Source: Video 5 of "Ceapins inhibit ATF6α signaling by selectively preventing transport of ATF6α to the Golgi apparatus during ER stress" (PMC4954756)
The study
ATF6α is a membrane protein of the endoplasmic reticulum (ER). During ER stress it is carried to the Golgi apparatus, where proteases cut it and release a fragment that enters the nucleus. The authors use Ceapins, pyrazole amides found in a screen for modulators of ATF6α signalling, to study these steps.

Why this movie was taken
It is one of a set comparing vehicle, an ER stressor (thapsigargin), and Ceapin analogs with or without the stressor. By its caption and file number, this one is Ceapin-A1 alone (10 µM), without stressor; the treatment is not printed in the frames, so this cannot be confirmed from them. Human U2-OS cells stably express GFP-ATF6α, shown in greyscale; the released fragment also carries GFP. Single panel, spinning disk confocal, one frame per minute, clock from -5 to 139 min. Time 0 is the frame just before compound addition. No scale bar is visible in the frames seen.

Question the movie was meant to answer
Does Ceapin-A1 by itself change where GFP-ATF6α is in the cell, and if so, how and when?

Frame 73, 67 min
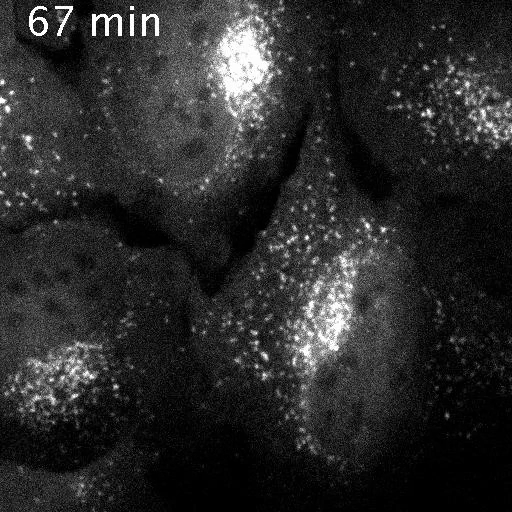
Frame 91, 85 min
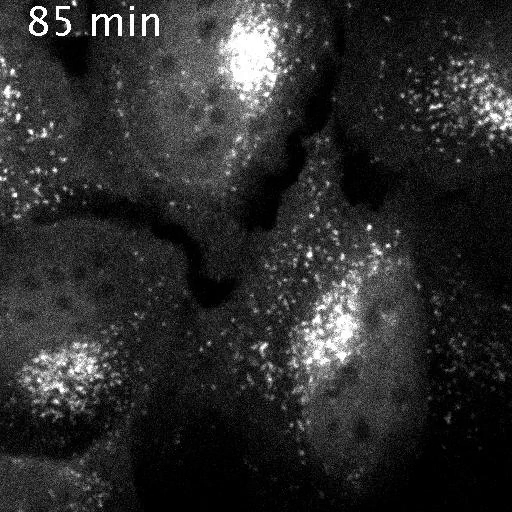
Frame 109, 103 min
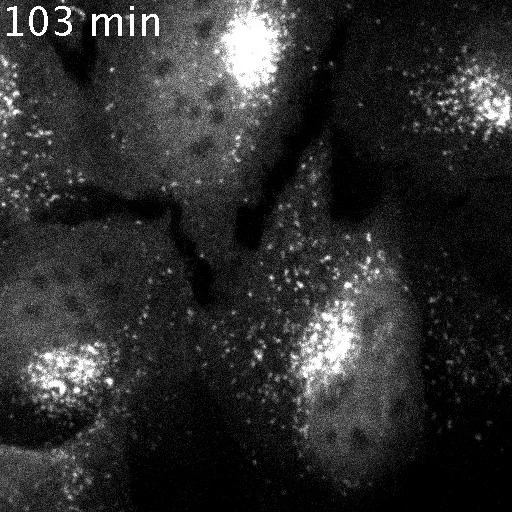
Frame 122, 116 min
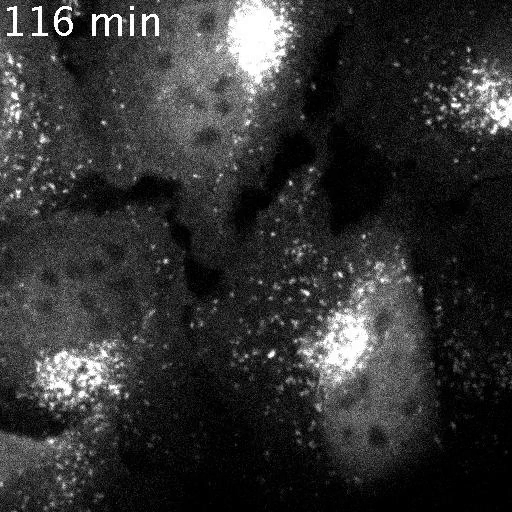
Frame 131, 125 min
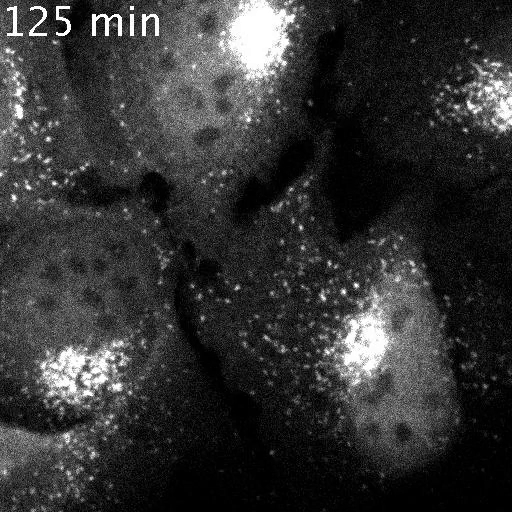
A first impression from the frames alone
A slow second phase packs clusters beside the nucleus more than an hour after they form. Seen: the lower-left pool tightens from about 58 min and the central pool after about 65 min. The central pool goes from a long strip along the nucleus to a compact round mass by 139 min and travels with the nucleus. Inference: carriers probably move toward the microtubule-organizing centre. This phase is separate in time from the fast clustering, so it may be a consequence of loading carriers with an ER protein, such as ER-carrier tethering that changes organelle distribution, or simply a result of changing cell shape.

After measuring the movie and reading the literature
Foci gather beside the nucleus without separate phase
After a drug makes the stress sensor ATF6α clump into dots, the patch of dots beside the nucleus became smaller in two of four cells over about two hours, but no separate step began after one hour, and the cause was not tested.

The tests that would decide the cause could not be run: there is no marker for peroxisomes, centrosome, microtubules or Golgi, no motor or microtubule inhibitor, and no correction for cell area and height.

The first reader described a slow second phase packing foci beside the nucleus more than an hour after they form. Packing is seen in 2 of 4 cells. The central pool shortens from 147 to 82 px and rounds; the lower-left pool halves in area, then partly re-expands. The upper pool tightens early but later enlarges, and the right-hand pool is cut by the frame edge.

A distinct onset near frame 64 is not seen in either assessable cell. One line describes the central shortening (R2 0.96), and lower-left shrinkage ends near frames 83-96. Along the central strip, foci already converge by 0.28+-0.09 %/min in frames 34-53. The picture is not perfectly uniform: no convergence is measured in frames 14-34, the largest values come after frame 96, and central area steepens at frame 121. Off-axis central foci do not move inward in frames 34-116, but outer lower-left foci do, to the end.

Brightening explains part of it: the centre doubles while the flank changes little, and a brightness-capped measure finds no steady central shrinkage until frame 124. Focus is stable.

Packing repeats in 2 of 2 cells of Video 3 and 1 of 3 in Video 4, both with stressor, but could not be confirmed in Video 6, the other Ceapin-alone movie. In vehicle, 1 of 2 ER strips shortens and thickens, yet 0 of 2 shrink in area. Vehicle therefore shows reshaping but not packing, and two cells without foci are a weak control.

I favour foci forming where the ER was already dense and then being gathered as that region remodels (about 50%). Transport toward the microtubule-organizing centre stays open (about 30%): the foci were later identified as ATF6α bridged to peroxisomes, and another ER tether concentrates endolysosomes near the nucleus. Golgi leakage is less likely.

The source paper prints this same field in Figure 1M, where tightening is visible; I found no description or measurement of it in the passages read. At 15-24 h of A7 foci are mostly spread. What is left as new is a time course in two cells, not a mechanism. Peroxisome and centrosome markers in vehicle and Ceapin, with nocodazole added after foci form, would decide.

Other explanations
(1) Transport of foci-bearing peroxisomes toward the microtubule-organizing centre, possibly caused by the tether (about 30%). For: Ceapin foci are ATF6α bridged to peroxisomal ABCD3; an ER tether can concentrate an organelle near the nucleus; real convergence; persistent inward motion in the lower-left cell; no area loss in 2 of 2 vehicle pools. Against: no inward motion of off-axis central foci in frames 34-116; Video 6 does not confirm it; tight masses are not the rule at 15-24 h of A7. Needs markers and nocodazole: not run.
(2) Leakage of GFP-ATF6α to the Golgi (about 10%). For: A1 inhibits only partially under stress; stress alone gives juxtanuclear patches; nucleoplasmic GFP rises 38 -> 112 in the central cell. Against: pools stay granular until saturation; minimal giantin overlap at 2.4 h, in stressed cells; a vehicle nucleus also rises, 30 -> 71.
(3) Mainly brightening, saturation, crowding or edges rather than movement (about 10%). For: the capped measure shows no steady central shrinkage before frame 124; the whole-cell spot area recovers; right cell is cut. Against: converging streaks and stable spot profile.

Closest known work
Nearest: PMC4954756 (source, opened): Figure 1M shows the same cells packing; what remains new is only the measured time course. PMC6588346 (opened by keyword passages): same foci explained as ATF6α-ABCD3 ER-peroxisome bridges; passages found do not describe slow redistribution. PMC8316374 (opened by passages): the ER tether SNX19 reduces endolysosome motility and concentrates them near the nucleus; similar principle, different organelle and tether. PMC5294785 (opened by passages): loss of the ACBD5-VAPB tether raises peroxisome motility; no packing found there. PMC5888202 (opened by passages): peroxisome-targeted MIRO1 moves peroxisomes to the periphery in COS-7. PMC6307868 (not opened, search opening only): peroxisome redistribution by ACBD5 in neurons.

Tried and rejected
Whole-cell area holding 50% of equal-weight spots: central 12114 -> 9780 -> 11999 px; lower-left 5607 -> about 6800 px, so neither shows sustained whole-cell collapse; depends on hand outlines and on merging of crowded spots. Lower vehicle nucleus box hit the bright rim and was discarded. Half-maximum outlines leaked into the nucleus in Video 6, the late Video 3 upper cell and the late Video 4 right cell; in Videos 4 and 6 two seeds collapsed onto one pool, so duplicates are not counted. The capped local-contrast redo was unstable. The radial test looks mainly across the strip and was therefore supplemented along its axis. Nucleus positions were placed by hand and interpolated.

